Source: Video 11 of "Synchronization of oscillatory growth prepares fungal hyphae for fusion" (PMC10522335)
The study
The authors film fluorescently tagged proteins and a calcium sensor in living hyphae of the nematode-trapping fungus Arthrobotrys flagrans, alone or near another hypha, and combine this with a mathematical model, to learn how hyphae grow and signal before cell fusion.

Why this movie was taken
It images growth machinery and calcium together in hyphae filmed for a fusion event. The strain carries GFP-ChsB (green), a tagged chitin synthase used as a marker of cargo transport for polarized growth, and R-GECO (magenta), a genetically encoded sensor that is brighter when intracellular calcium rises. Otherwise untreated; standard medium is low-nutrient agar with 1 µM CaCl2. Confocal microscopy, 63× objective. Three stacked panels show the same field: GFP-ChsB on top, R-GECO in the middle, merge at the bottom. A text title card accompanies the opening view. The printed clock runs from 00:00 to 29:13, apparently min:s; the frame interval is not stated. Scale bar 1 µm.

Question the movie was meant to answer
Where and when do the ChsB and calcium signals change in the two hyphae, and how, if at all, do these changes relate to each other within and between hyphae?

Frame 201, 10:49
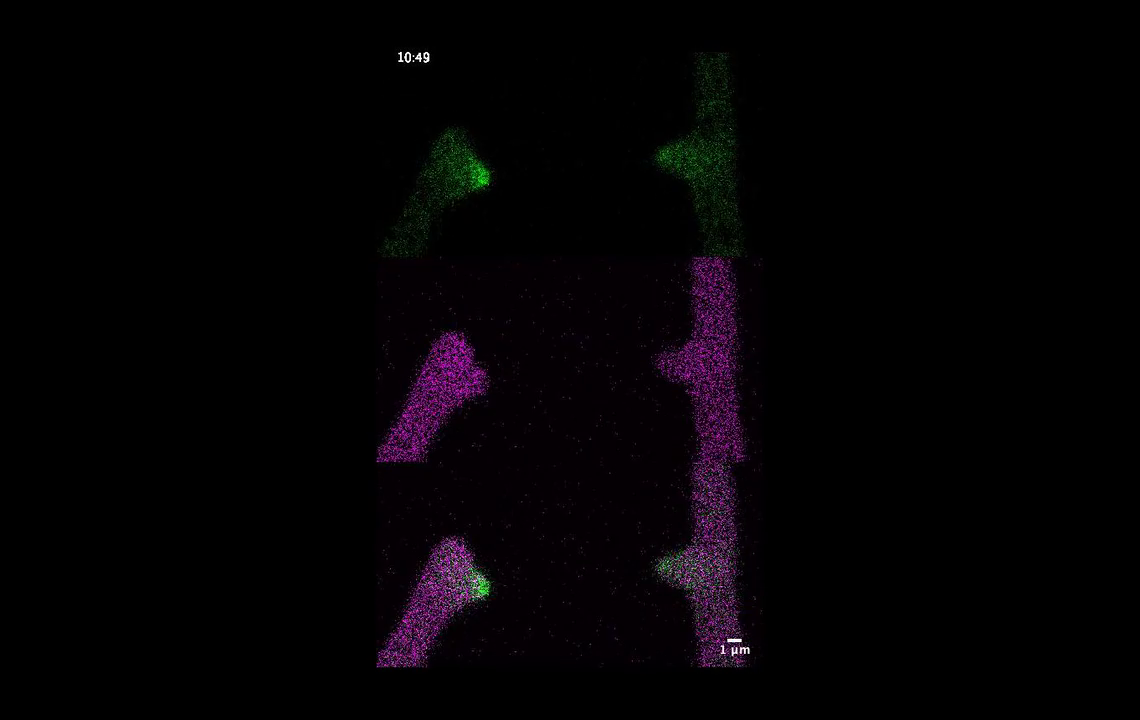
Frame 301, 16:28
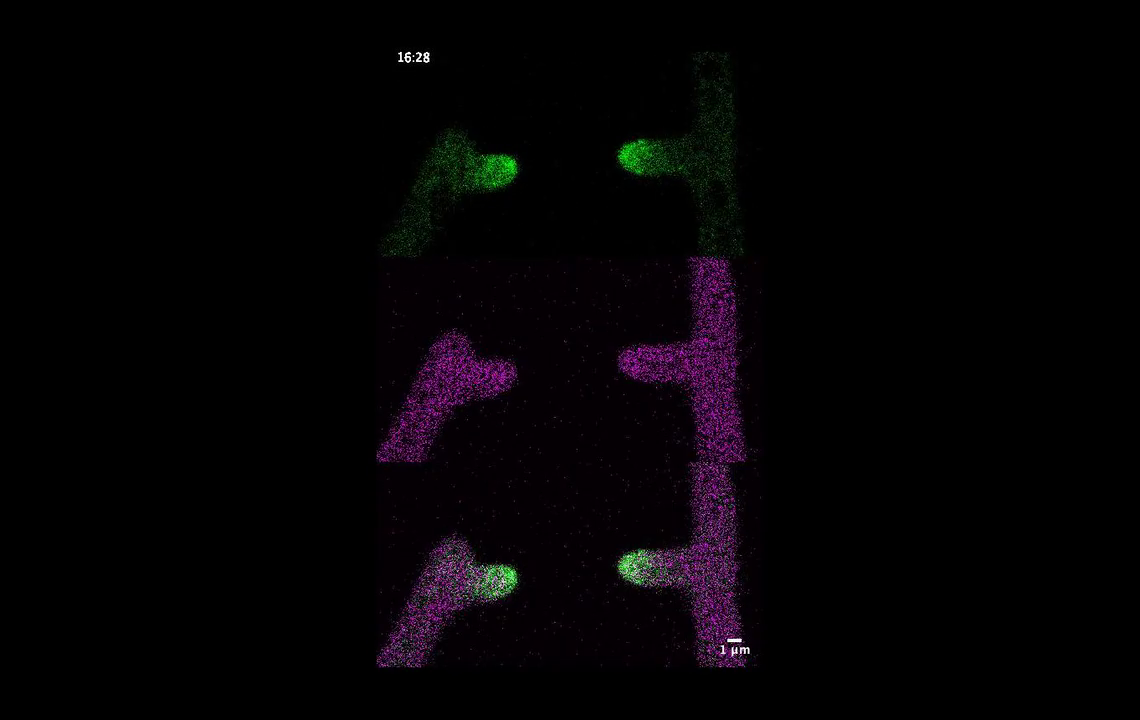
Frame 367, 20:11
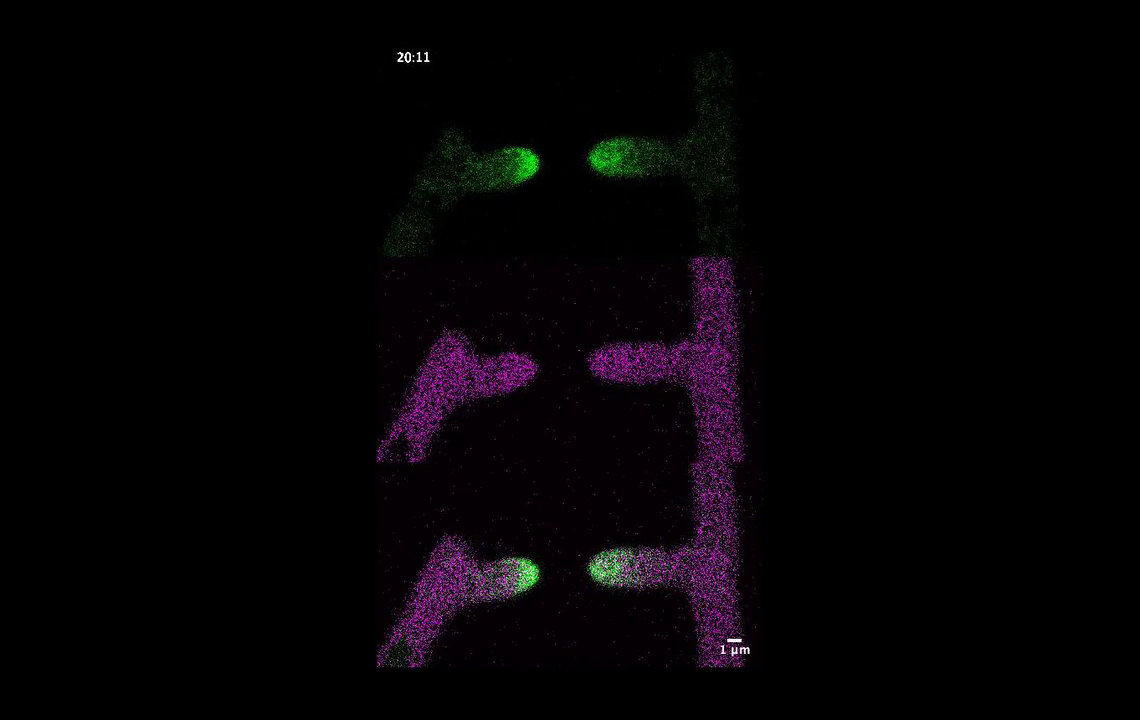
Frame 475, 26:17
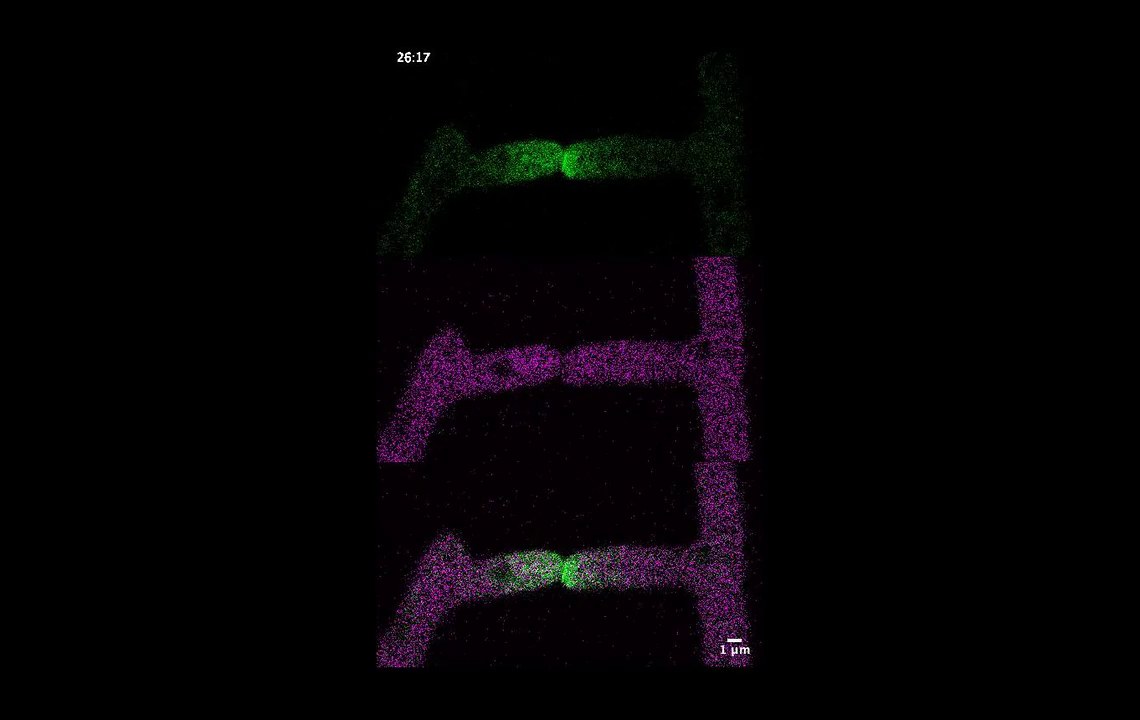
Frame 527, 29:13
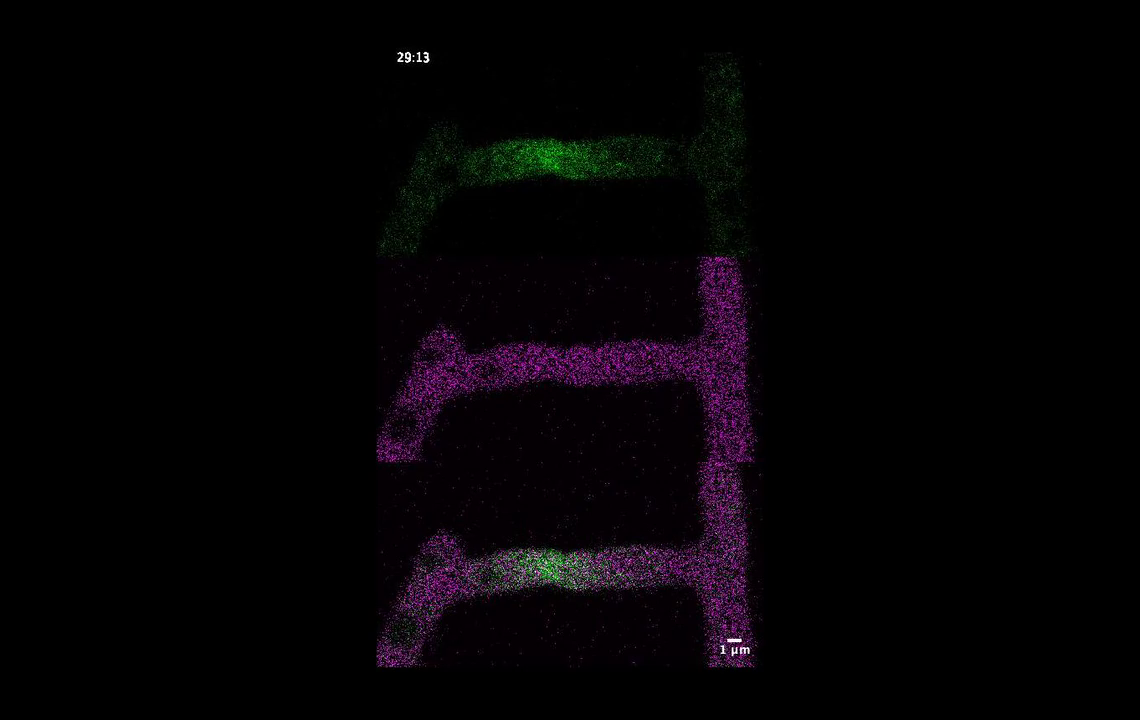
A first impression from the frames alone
ChsB keeps alternating between the cells after regular calcium pulses have faded. Frames: for about 17 min each ChsB pulse comes with a cell-wide R-GECO rise in the same hypha. After about 18 min the R-GECO pulses become weak and irregular, and none is clear after 24:21. ChsB still shifts from side to side at the contact face until the end. Known: calcium pulses in other fungi help actin remodelling and secretion, so a calcium-gated cargo cycle would be the simple expectation. Inference: the alternator may run without large calcium pulses, with calcium as an output or as a requirement only at longer range. Small or tip-local calcium pulses that R-GECO cannot show, or a bleached sensor, would also fit.

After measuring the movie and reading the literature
Cargo rhythm outlasts strong calcium pulses at contact
In the one pair of fungal hyphae where both were filmed, the growth-cargo signal kept changing rhythmically after the tips touched, while the cell-wide calcium pulses that had matched it became uneven and then shrank to small residual rises.

First, what is missing. Only one movie, with one pair, records ChsB and calcium together, so the claim cannot be repeated here. The deciding test, removing calcium once the tips are close, cannot be run. My own mechanism, calcium pulses failing to recover as the cycle quickens, failed: amplitude does not follow the preceding interval once time is removed.

What is seen. Two facing hyphae gather the chitin synthase ChsB at their tips in turn. During the first 18 minutes, 18 of 21 ChsB peaks carry a calcium rise above both neighbouring troughs, in the same hypha. Calcium far from the tip agrees, so this is not bleed-through.

From 18 to 25 minutes calcium is uneven rather than simply weak. Two left pulses, at 20:32 and 24:22, match the largest early ones, so the sensor still works. The average rise at ChsB peaks persists, yet only 3 of 10 single peaks beat both troughs and the right-hypha correlation is not significant. The link has loosened.

After about 24:50, shortly after touching, real calcium variation is a quarter to a third of its mid-movie level in both hyphae, while ChsB keeps about two thirds. Calcium per unit ChsB drops from 0.47 and 0.41 to 0.18 and 0.12. Five of six late ChsB peaks still carry a small rise, though two left-hypha correlations are not significant. ChsB remains rhythmic beyond correlated noise, but strict side-to-side alternation is not proven. The rhythm also quickens, from 101 to 67 seconds, clearest on the left.

So the fade is real and the amplitudes part; independence from calcium is not shown. EGTA abolishes ChsB oscillation in the paper, but in a different setting. Local or very brief calcium signals, and mixing in the last minutes, remain possible.

Video 10, without ChsB, argues against a general rule: before contact one of two hyphae fades and the other does not; afterwards the second weakens but still pulses. The quickening is absent from Videos 9 and 10.

The source paper already plots these traces in Fig. 4d and describes only synchronized oscillation. Its simulation of calcium supply does not address contact. In Neurospora, EOP-1 is known to keep oscillating at the contact point. What is left as new is the loss of calcium amplitude relative to ChsB at contact, in one pair.

Next: fast ratiometric imaging of both signals through contact in many pairs, with calcium removed only at close range.

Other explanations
Not exclusive. (a) ChsB alternator independent of calcium, calcium an output. For: ChsB persists with 2-3% R-GECO; match only 3 of 10 at 18-24.9 min. Against: late residue in 5 of 6; in the paper 5 mM EGTA removes obvious ChsB oscillation, though this was long exposure, not close-range pairs. The needed test, calcium removal after tips are close, cannot be run here. 0.2.
(b) Bleached sensor. For: late baseline drop of about 12%. Against: full pulse at 24:22 and loss in relative amplitude. 0.05.
(c) Tip-local calcium missed. Against: tip 22 px is not better coupled late. Not resolvable by this sensor. 0.15.
(d) Pulses too brief for 6.8 s sampling. For: very narrow events at 14:47, 18:10, 18:50 and 24:22. Against: full size when seen; missing almost all later ones is unlikely. 0.15.
(e) Cytoplasmic mixing or wall closure. For: R-GECO cleft fills from 26-27 min. Against: fade starts by 24:50 with a dark cleft present. 0.15, last minutes only.
(f) Boundary jitter making ChsB alternate. Against: correlation with boundary -0.15; rhythm survives excluding 3 px. 0.03.
(g) Saturating shared signal: the paper's model loses oscillation at high medium calcium (Fig. 4 supplement 2). Against: it would silence the activator rhythm too, while ChsB continues. 0.05.

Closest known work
Nearest independent: PMC13075794 (opened, passages; N. crassa 2026): GFP-EOP-1 continues to oscillate at the contact point, then the merged unit is in phase. Same: a tip rhythm outlasts contact. Different: protein, species, and no paired calcium in the passages read. PMC10522335 (opened; source): plots the traces, claims synchrony. PMC12561907 (opened, passages): chitin synthase regulator CSR-3 gathers at contact zones and protects fusion under low calcium; no rhythm found in the passages. PMC5371762 (opened, passages): pollen calcium follows growth while secretion leads. PMC4238974 (abstract only): MAK-2/SOFT alternation. Takeshita 2017 is known only as cited by the source. Left as new: the measured loss of calcium amplitude relative to ChsB at contact, in one pair.

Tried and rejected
Incomplete calcium recovery at shorter periods: tested and not supported. Boundary jitter, bleaching, lamp flicker, GFP bleed-through and saturation as sole causes. Partial-frame calcium bands: none. Band-passed correlations set aside as inflated. Contact alone silences calcium: contradicted by the right hypha of Video 10 up to the touch, although it too weakens afterwards. Period shortening as a general feature: absent in Video 10 until after contact, and Video 9 actin intervals lengthen. Strict late antiphase: not shown.

